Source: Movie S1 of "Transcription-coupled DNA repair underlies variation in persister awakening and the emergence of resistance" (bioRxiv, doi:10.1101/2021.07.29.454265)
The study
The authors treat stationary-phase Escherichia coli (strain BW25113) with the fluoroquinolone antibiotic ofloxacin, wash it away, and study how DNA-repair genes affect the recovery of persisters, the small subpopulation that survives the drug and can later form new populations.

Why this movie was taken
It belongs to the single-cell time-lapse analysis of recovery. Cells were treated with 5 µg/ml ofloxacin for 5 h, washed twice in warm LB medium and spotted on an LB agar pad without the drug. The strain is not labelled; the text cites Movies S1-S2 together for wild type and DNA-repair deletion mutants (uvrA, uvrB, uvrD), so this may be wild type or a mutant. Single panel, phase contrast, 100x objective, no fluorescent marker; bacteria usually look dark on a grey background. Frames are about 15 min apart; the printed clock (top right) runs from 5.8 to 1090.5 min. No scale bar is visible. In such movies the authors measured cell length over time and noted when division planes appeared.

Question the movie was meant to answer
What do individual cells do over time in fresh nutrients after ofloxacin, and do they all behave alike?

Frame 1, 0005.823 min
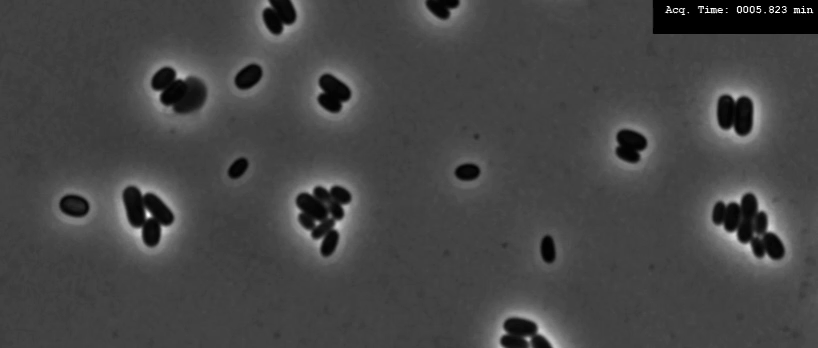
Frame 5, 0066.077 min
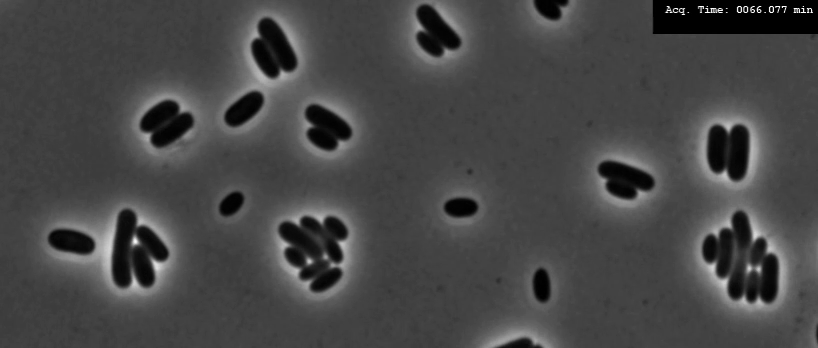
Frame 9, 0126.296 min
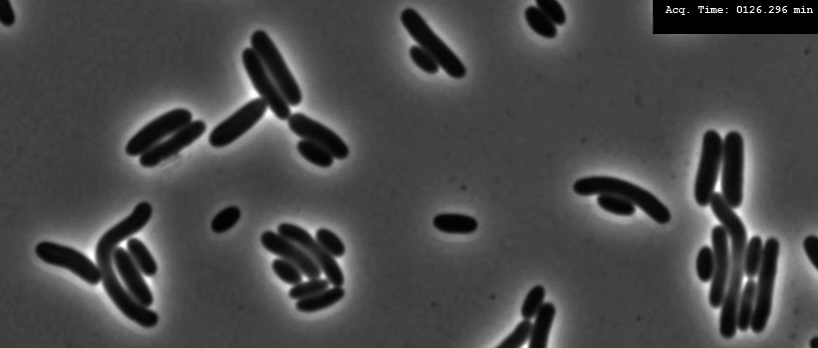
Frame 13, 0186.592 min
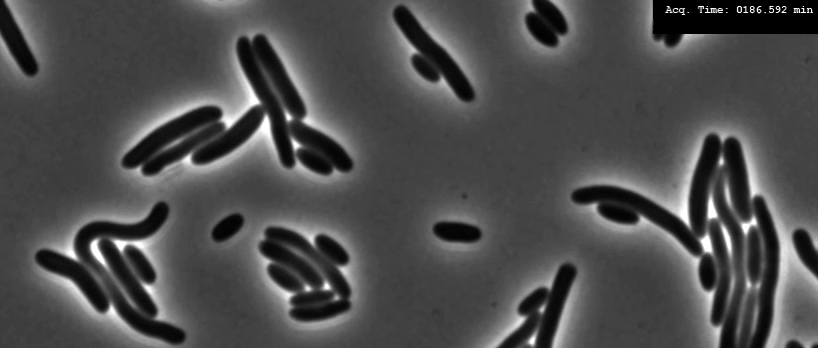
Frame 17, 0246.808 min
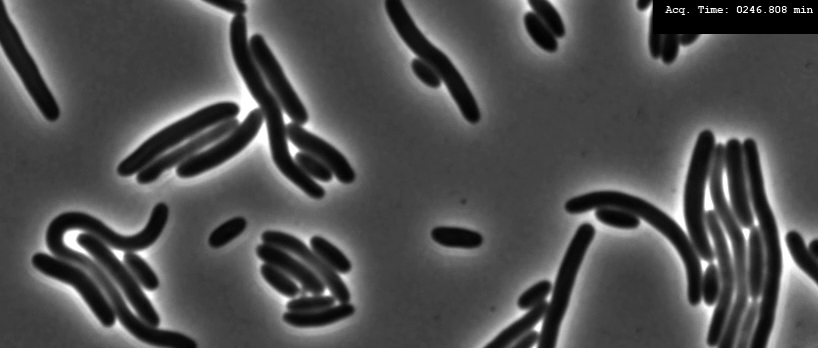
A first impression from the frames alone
The first cells to regain division were slow starters, while several vigorous early elongators lysed or stayed blocked. Seen: the two founders of the first dividing lineages lengthened little in the first hours, then sped up and divided (notch at frame 26, second founder split at frames 35-37). Faster filaments lysed (frames 20-21, 23-24, 50-51) or remained undivided. Known: replication meeting fluoroquinolone-damaged DNA can make breaks worse, so delayed growth can leave time for repair. Inference: growth lag may favour recovery, beyond dormancy during the drug itself. Only two founders support this, and other slow cells stalled or lysed, so it could be chance.

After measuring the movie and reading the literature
Early slow growth does not mark eventual survivors
After the antibiotic was washed away, two of the three measured founders of new lineages lengthened slowly at first, but seven other equally slow cells were not seen to recover, and the paper itself already reports that survivors lengthen more slowly on average than doomed cells.

After ofloxacin is washed away, most E. coli cells lengthen, but few found a lasting lineage. The first reader proposed that the first cells to divide were slow starters while vigorous elongators failed, and inferred that lag gives time for repair.

The count speaks against reading early slowness as a sign of recovery. Of 21 cells measurable at frames 1 and 9, nine were slow and two of these founded lineages, against one of twelve faster cells (p = 0.55). The seven other slow cells were not seen to divide repeatedly. A lone rod with nearly the same starting length as the isolated founder plateaued and lysed at frame 20. The reader missed a third lineage, founded by a cell of median early rate (1.88-fold), which constricted by frame 36, about when the second founder split. Two of the comparison filaments were off-frame or cut at the start.

What was seen by the first reader is nevertheless there. In two hours the cluster's outer cell grew 1.47-fold and the isolated rod 1.38-fold, while the left trio filament grew 3.65-fold. The outer cell then sped up, roughly doubling between frames 19 and 25, and split at frame 26; the rod sped up less and split at 35-37. Several long filaments lysed or stayed undivided.

Other movies give weak, mixed support, one founder each. The first S3 founder had the lowest early ratio of seven cells, by a narrow margin, and doubled late; it also began longest. The S4 founder grew 1.79-fold, slower than elongating neighbours, faster than stalled cells. S2 was untraceable. Strains are unlabelled.

The source paper already reports the average trend: sensitive cells elongate faster than persisters during the awakening lag (Fig. S2 caption), with longer persister lags in Figure 2. An earlier study with the same regimen found no consistent growth difference between five persisters and 25 other cells.

The causal idea is also in print: imposed growth inhibition after fluoroquinolone raises persister levels by giving time for repair. This movie cannot test it; it has no reporter of damage, replication or SOS. The paper's own mutants caution against a simple version: loss of Mfd shortens lag without lowering survival, and the long-lag double mutant does not survive better.

I conclude that this is a real but selectively described example of published heterogeneity, with cause untested.

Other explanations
(a) Delay itself gives time for repair and so favours recovery: about 10% as the main cause here. For: imposed growth inhibition after fluoroquinolone raises persister levels (PMC13592689); MazF account in PMC12787295. Against: 7 of 9 slow cells not seen to recover, R1 not slow, lone rod lysed; in the paper, mfd deletion or thiourea shortens lag with no change in survival, and Fig. 4A-B shows the long-lag mfd uvrD double mutant with no higher persister fraction than wild type (nominally lower) and the short-lag mfd mutant with no lower fraction (nominally higher). Those are mutants, so they limit rather than exclude the idea.
(b) Chance in a small sample is sufficient for this field taken alone: p = 0.09-0.55. Compatible with the main explanation.
(c) Less damage or more chromosome copies set both rate and survival: possible, about 10-20%, no nucleoid marker. PMC11077951 abstract says two-chromosome cells yield more persisters; F1 and F2 were among the shortest at the start (24 px), S3's founder was the longest of its 7 cells, so length gives no consistent hint.
(d) Local crowding: about 5%; F2 and the lone rod were both isolated, similar in size, with opposite fates.
(e) Selective reading contributed: R1 was overlooked and slow failures were not counted.

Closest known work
Nearest: the source preprint 10.1101/2021.07.29.454265 (opened): same observation as population averages; nothing remains as new except the within-field count of slow failures, which is a negative detail.
PMC6414640 (Nat Commun 2019, passages opened): same dose and duration; NO consistent distinguishing feature between 5 persisters and 25 non-persisters in growth/elongation, in line with the poor prediction here.
PMC13592689 (PLoS Genet 2026, passages opened): transient growth inhibition after treatment raises persister abundance by giving time for repair, if recA or uvrD is present; same causal idea, imposed delay in populations rather than natural single-cell lag.
PMC12787295 (review 2026, passages opened): MazF delay as a repair window; premature awakening lowers recovery.
PMC11077951 (mBio 2024, not opened, abstract only): chromosome number affects fluoroquinolone persistence.

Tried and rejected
First S3 tracking lost every cell after frame 1 because of a 31 px stage jump; repeated with drift correction, which moved the founder's doubling to about frame 33, earlier than I had read by eye. Rod at x=550 dropped (touches neighbours from frame 8); CL2 dropped (may be two cells). Founders in S2 untraceable. 'Slow cells are the recoverers' rejected on the count 2 of 9. 'Slowest cell recovers' rejected: T2 was slowest and did not. Frame differences show drift but no duplicated frames.

